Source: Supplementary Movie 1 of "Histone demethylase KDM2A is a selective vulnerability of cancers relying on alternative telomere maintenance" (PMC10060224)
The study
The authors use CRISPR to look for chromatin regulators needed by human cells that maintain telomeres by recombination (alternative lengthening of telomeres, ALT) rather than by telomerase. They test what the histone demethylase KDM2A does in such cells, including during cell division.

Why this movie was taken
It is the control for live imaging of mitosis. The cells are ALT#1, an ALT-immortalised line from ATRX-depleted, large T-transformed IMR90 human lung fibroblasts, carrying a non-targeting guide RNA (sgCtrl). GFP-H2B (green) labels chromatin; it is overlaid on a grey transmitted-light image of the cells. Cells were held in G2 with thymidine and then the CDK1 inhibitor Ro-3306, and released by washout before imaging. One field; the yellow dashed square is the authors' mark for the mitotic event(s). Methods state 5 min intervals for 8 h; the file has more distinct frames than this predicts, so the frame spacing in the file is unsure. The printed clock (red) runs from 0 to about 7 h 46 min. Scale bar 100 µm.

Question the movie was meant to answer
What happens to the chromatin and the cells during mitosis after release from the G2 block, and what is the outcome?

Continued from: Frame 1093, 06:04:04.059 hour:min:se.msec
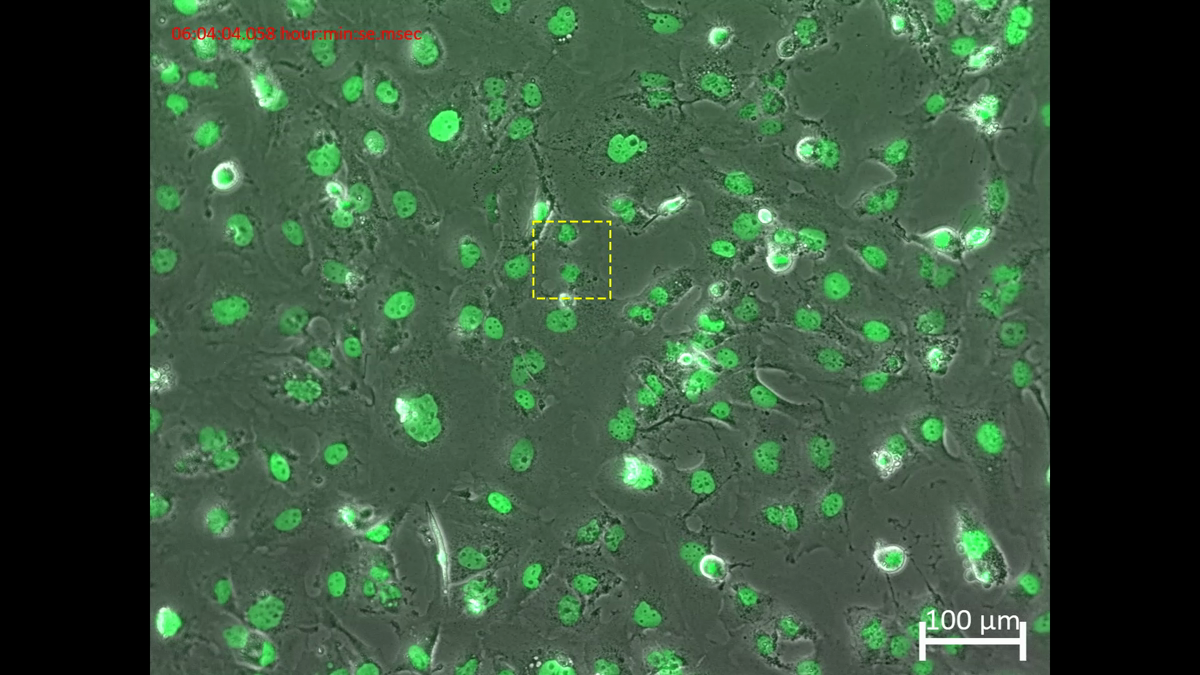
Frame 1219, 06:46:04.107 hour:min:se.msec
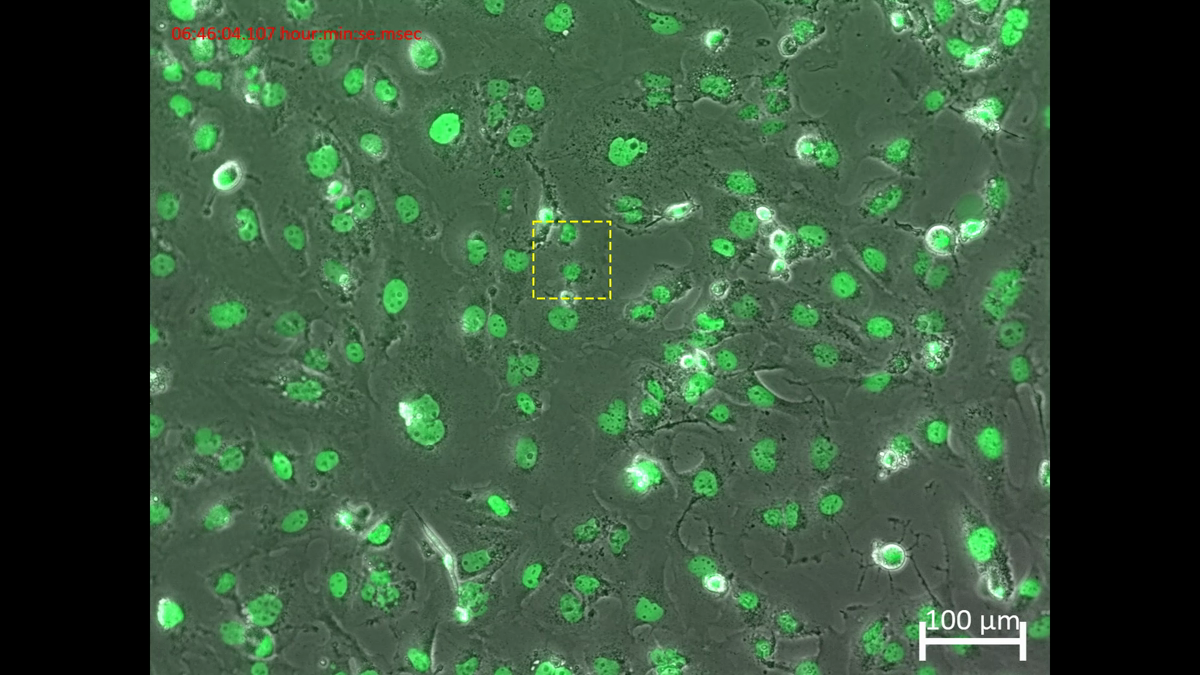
APC/C has probably just fired in the late cell to the right of the square, where I had read the bar-like H2B mass as a metaphase plate. It stays undivided for over half an hour, then between about 6:38 and 6:46 becomes two small refractile bodies, each with H2B. This supports the plate reading and fits a checkpoint satisfied late, followed by rapid anaphase and furrowing. Fine bridges would be missed.

CDK1 may still be driving entry: a tapered cell near the right edge drops its processes and rounds by about 6:18 around one compact mass. The sphere above the scale bar remains undivided, anchored by radiating strands, so its spindle checkpoint may still be unsatisfied. The upper-left sphere becomes oval at the end, possibly starting anaphase, but without separated chromatin.

A refractile cell farther up flattens, consistent with re-adhesion. The small blebbing cell remains a cluster of vesicle-like lobes, still favouring apoptosis. The squared cell's daughters remain flat, with separate nuclei.

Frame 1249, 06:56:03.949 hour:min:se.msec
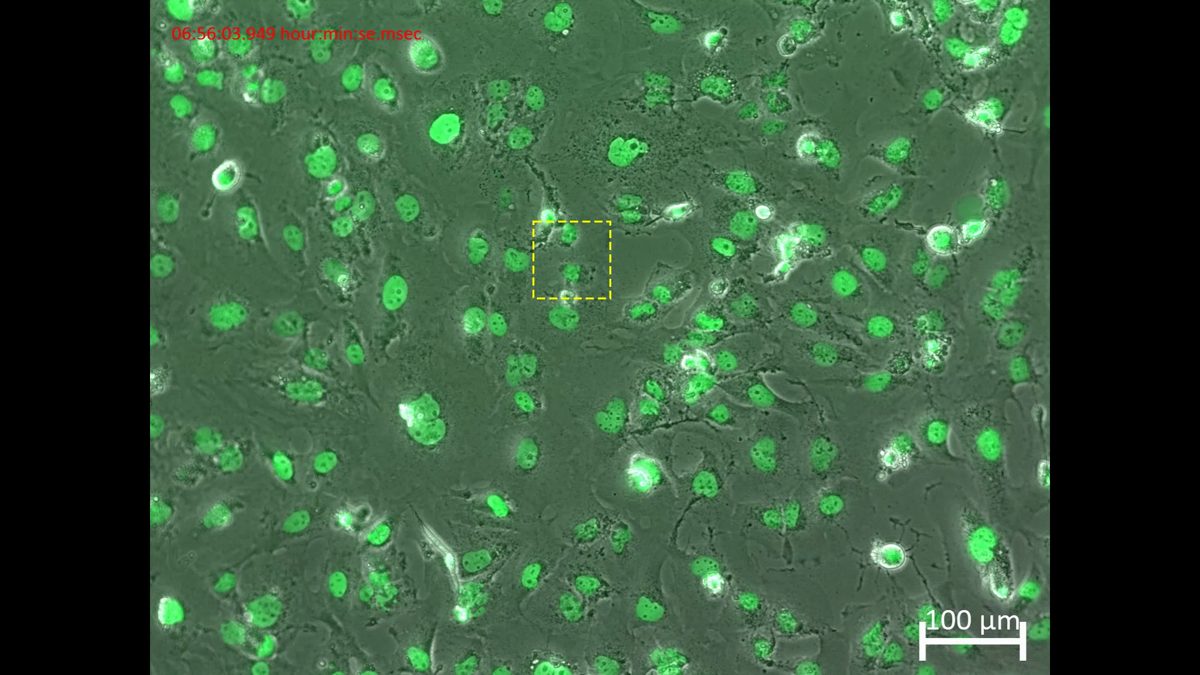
Actomyosin remodelling now follows furrowing in the late pair to the right of the square. Within about four minutes its two refractile bodies lose their rounded outlines and draw into a ragged, elongated shape, with H2B crowded along it. Earlier dividers blebbed in the same way before re-adhering, so turbulent cortical relaxation as CDK1 falls is likely. The crowded H2B no longer resolves cleanly into two masses, so furrow regression, missegregation or death cannot be excluded. A small round body beside them stays separate and unchanged.

The upper-left cell remains oval around one H2B mass, so my suggestion of starting anaphase gains no support: anaphase should have separated the sisters within these ten minutes. The rounded cell near the right edge and the sphere above the scale bar also stay undivided, consistent with the checkpoint still restraining APC/C, though that is not shown directly.

The blebbing cell at lower right keeps its vesicle-like lobes, still favouring apoptosis. The squared cell's daughters remain flat, with separate nuclei.

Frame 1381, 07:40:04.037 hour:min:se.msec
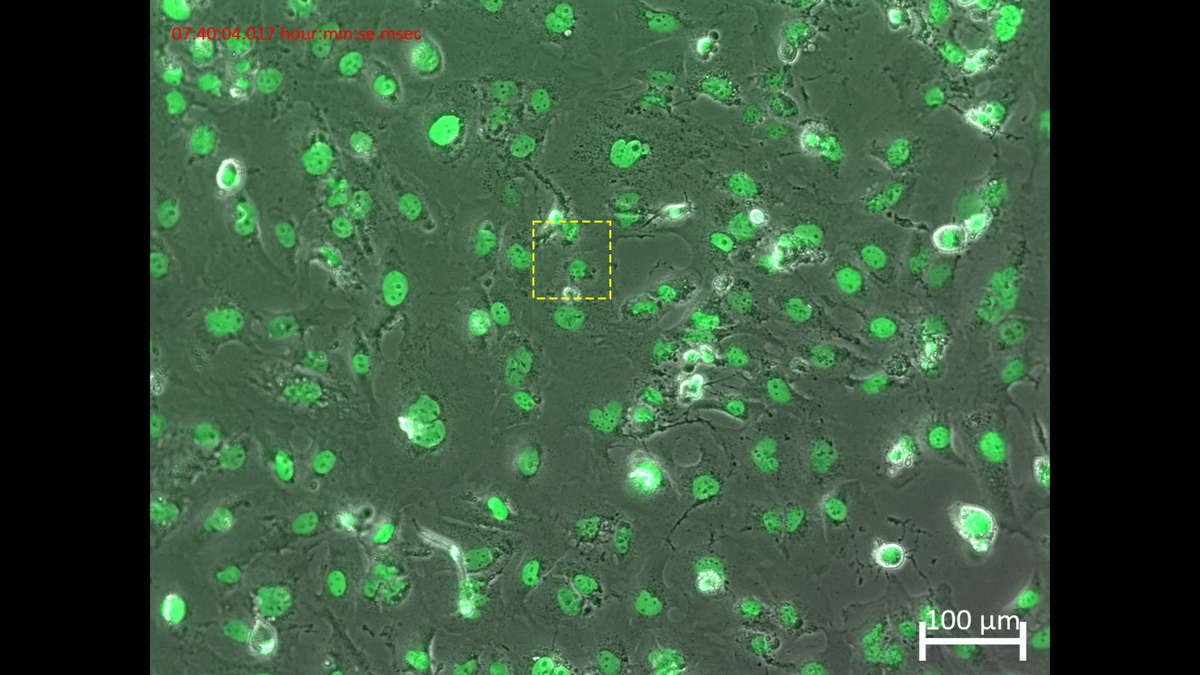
A large cell above the scale bar has suddenly lost its adhesions under actomyosin tension. It stays fully spread, with its large bilobed nucleus, through 7:30, then by 7:32 has retracted body and tail into a refractile, uneven mass. The collapse takes two minutes or less, whereas the cell below the square took about half an hour to round at mitotic entry. That speed favours detachment or apoptotic contraction over ordinary CDK1-driven rounding. Its H2B stays bright without resolved chromosomes or plate, so late mitotic entry is not excluded; the nucleus's size and shape suggest high ploidy. A small refractile body carrying H2B, already lodged on its tail, is pulled in with it.

In the crowded group to the lower right of the square, a flatter cell likewise retracts abruptly at about 7:08 to 7:12, leaving thin strands, and then turns knobbly. It does not become a smooth sphere, so its fate is equally open.

The late pair right of the square loses refractility and flattens, favouring post-cytokinetic re-adhesion over death, though its H2B still cannot be counted cleanly. The upper-left oval cell, the right-edge rounded cell and the strand-anchored sphere remain undivided, consistent with prolonged checkpoint arrest. The squared cell's daughters keep separate, interphase-like nuclei, about six hours after segregation, with no sign of regression.

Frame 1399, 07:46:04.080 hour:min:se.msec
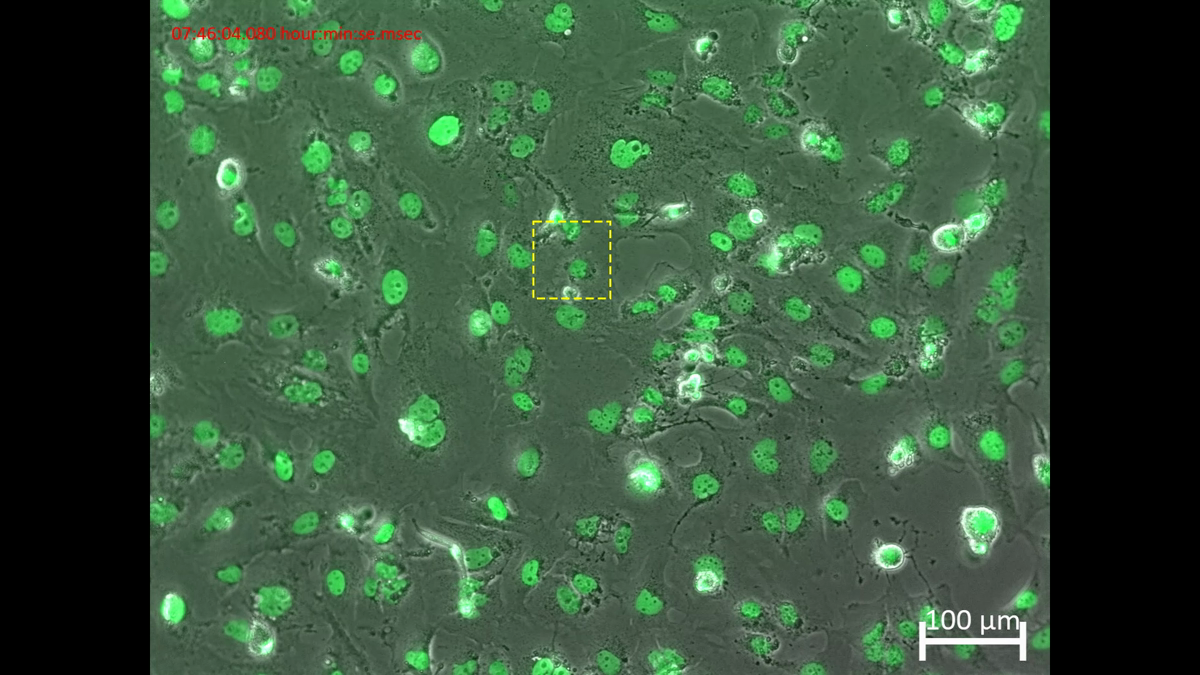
The large cell above the scale bar is still raising cortical tension: over six minutes its angular body draws into a rounder, strongly refractile one. One big H2B mass stays undivided, and the small H2B-bearing lobe below it is probably the body that sat on its tail before the collapse, not a new fragment of its own nucleus. Smoother rounding keeps late mitotic entry possible despite the abrupt start, but no chromosomes or plate are resolved. To the left of the square, a smaller elongated cell pulls in within about four minutes to a compact, ragged, refractile body, so late entry, retraction or death all remain possible.

The strand-anchored, upper-left and right-edge rounded cells still do not divide, so any that are mitotic have not visibly triggered anaphase.

The squared cell's daughters remain flat, with one nucleus each. ALT cells with KDM2A can thus segregate chromatin into two groups that re-form separate interphase-like nuclei, but this control field is far from uniformly faithful. Other cells in it end with touching or bilobed nuclei, three clustered H2B bodies, or apparent death. Mitotic timing varies widely, and abscission and the finest bridges are unresolved.

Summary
Relieving CDK1 of Ro-3306 lets G2 fibroblasts round, condense chromatin and build spindles. APC/C then probably frees the sisters and lowers CDK1, so that cells furrow, bleb, re-adhere and rebuild nuclei; only chromatin and cell shape are seen directly. At clock zero most cells are flat interphase cells, and many round within the first hour. The squared cell is round by 0:20, keeps one H2B mass until about 1:26 to 1:30, has two by 1:32 to 1:34 and is re-gripping by 1:40. Its H2B masses go from about 20 µm apart at 2:30 to 29 at 2:40 and 38 at 5:04, as interphase-like nuclei in flat cells without visible regression. Others divide at staggered times: below the square (1:58), to its lower right (2:20 to 2:46), upper right and lower right (3:24 to 3:34), right edge (3:48), near the scale bar (4:20), beside the square and near the top right (4:26 to 4:30), lower left (about 4:34) and right of the square (6:44). Entry continues past 5:30. Not all exits are clean: at least two divisions show probable H2B bridges, one divides three ways, and several end with touching or clustered nuclei. Some cells appear to die, and several spheres remain undivided at 7:46.

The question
The movie answers this partly. For the squared cell the gross outcome is clear: one compact chromatin mass becomes two, the daughters spread apart and each keeps one nucleus, consistent with successful mitosis in an sgCtrl ALT cell. Late on, a refractile neighbour crowds the upper nucleus. The rest of the field is mixed. The sisters below the square re-form nuclei that come back together by 4:24, and the pair beside the square separates only slowly, so two cells and one binucleate cell cannot always be told apart without a membrane marker. Fine bridges, laggards and abscission are not resolved, so error rates cannot be scored, but the control is not error-free. That matters for KDM2A: in the companion KDM2A-depleted movie the marked cell stays round until about 4:30 and is a ragged cluster by 5:00, yet ragged and multi-bodied outcomes occur here too. Only counts across many cells could show an effect of KDM2A.

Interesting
First, chromatin bridges and cytokinesis. Near the scale bar an H2B strand joins masses 19 µm apart at 4:24; they return to under 7 µm by 4:38 and end as one bilobed mass. A similar strand near the top right (4:30 to 4:40) ends instead in two separate nuclei. In telomere-deficient epithelial cells, bridges abort cytokinesis and give binucleate polyploid cells (PMC3343085); entangled or fused ALT telomeres could do the same here, but that is a guess. Test: label telomeres, UFB protein PICH and membrane, and compare ALT with telomerase-positive cells.

Second, ploidy may feed further errors. A probably binucleate right-edge cell enters mitosis at about 1:20, stays round for about two hours and ends with three H2B bodies; a lower-left cell with a very large nucleus splits into three lobes at 4:36 and ends with clustered bodies and small fragments. Extra centrosomes are likely but unseen. Test: image centrin and SiR-tubulin, sorted by starting nuclear number.

Third, mitotic duration varies. One sphere beside the square was round by 1:30 yet divided near 4:26, and another, lower right, stayed round from 0:40 to 5:06 and then blebbed as if dying. Checkpoint delay from DNA damage, large T or Ro-3306 aftermath could explain it; I am confident of the delay, not the cause. Test: image cyclin B1 and a caspase-3/7 reporter, with and without an MPS1 inhibitor, in unsynchronised cells.

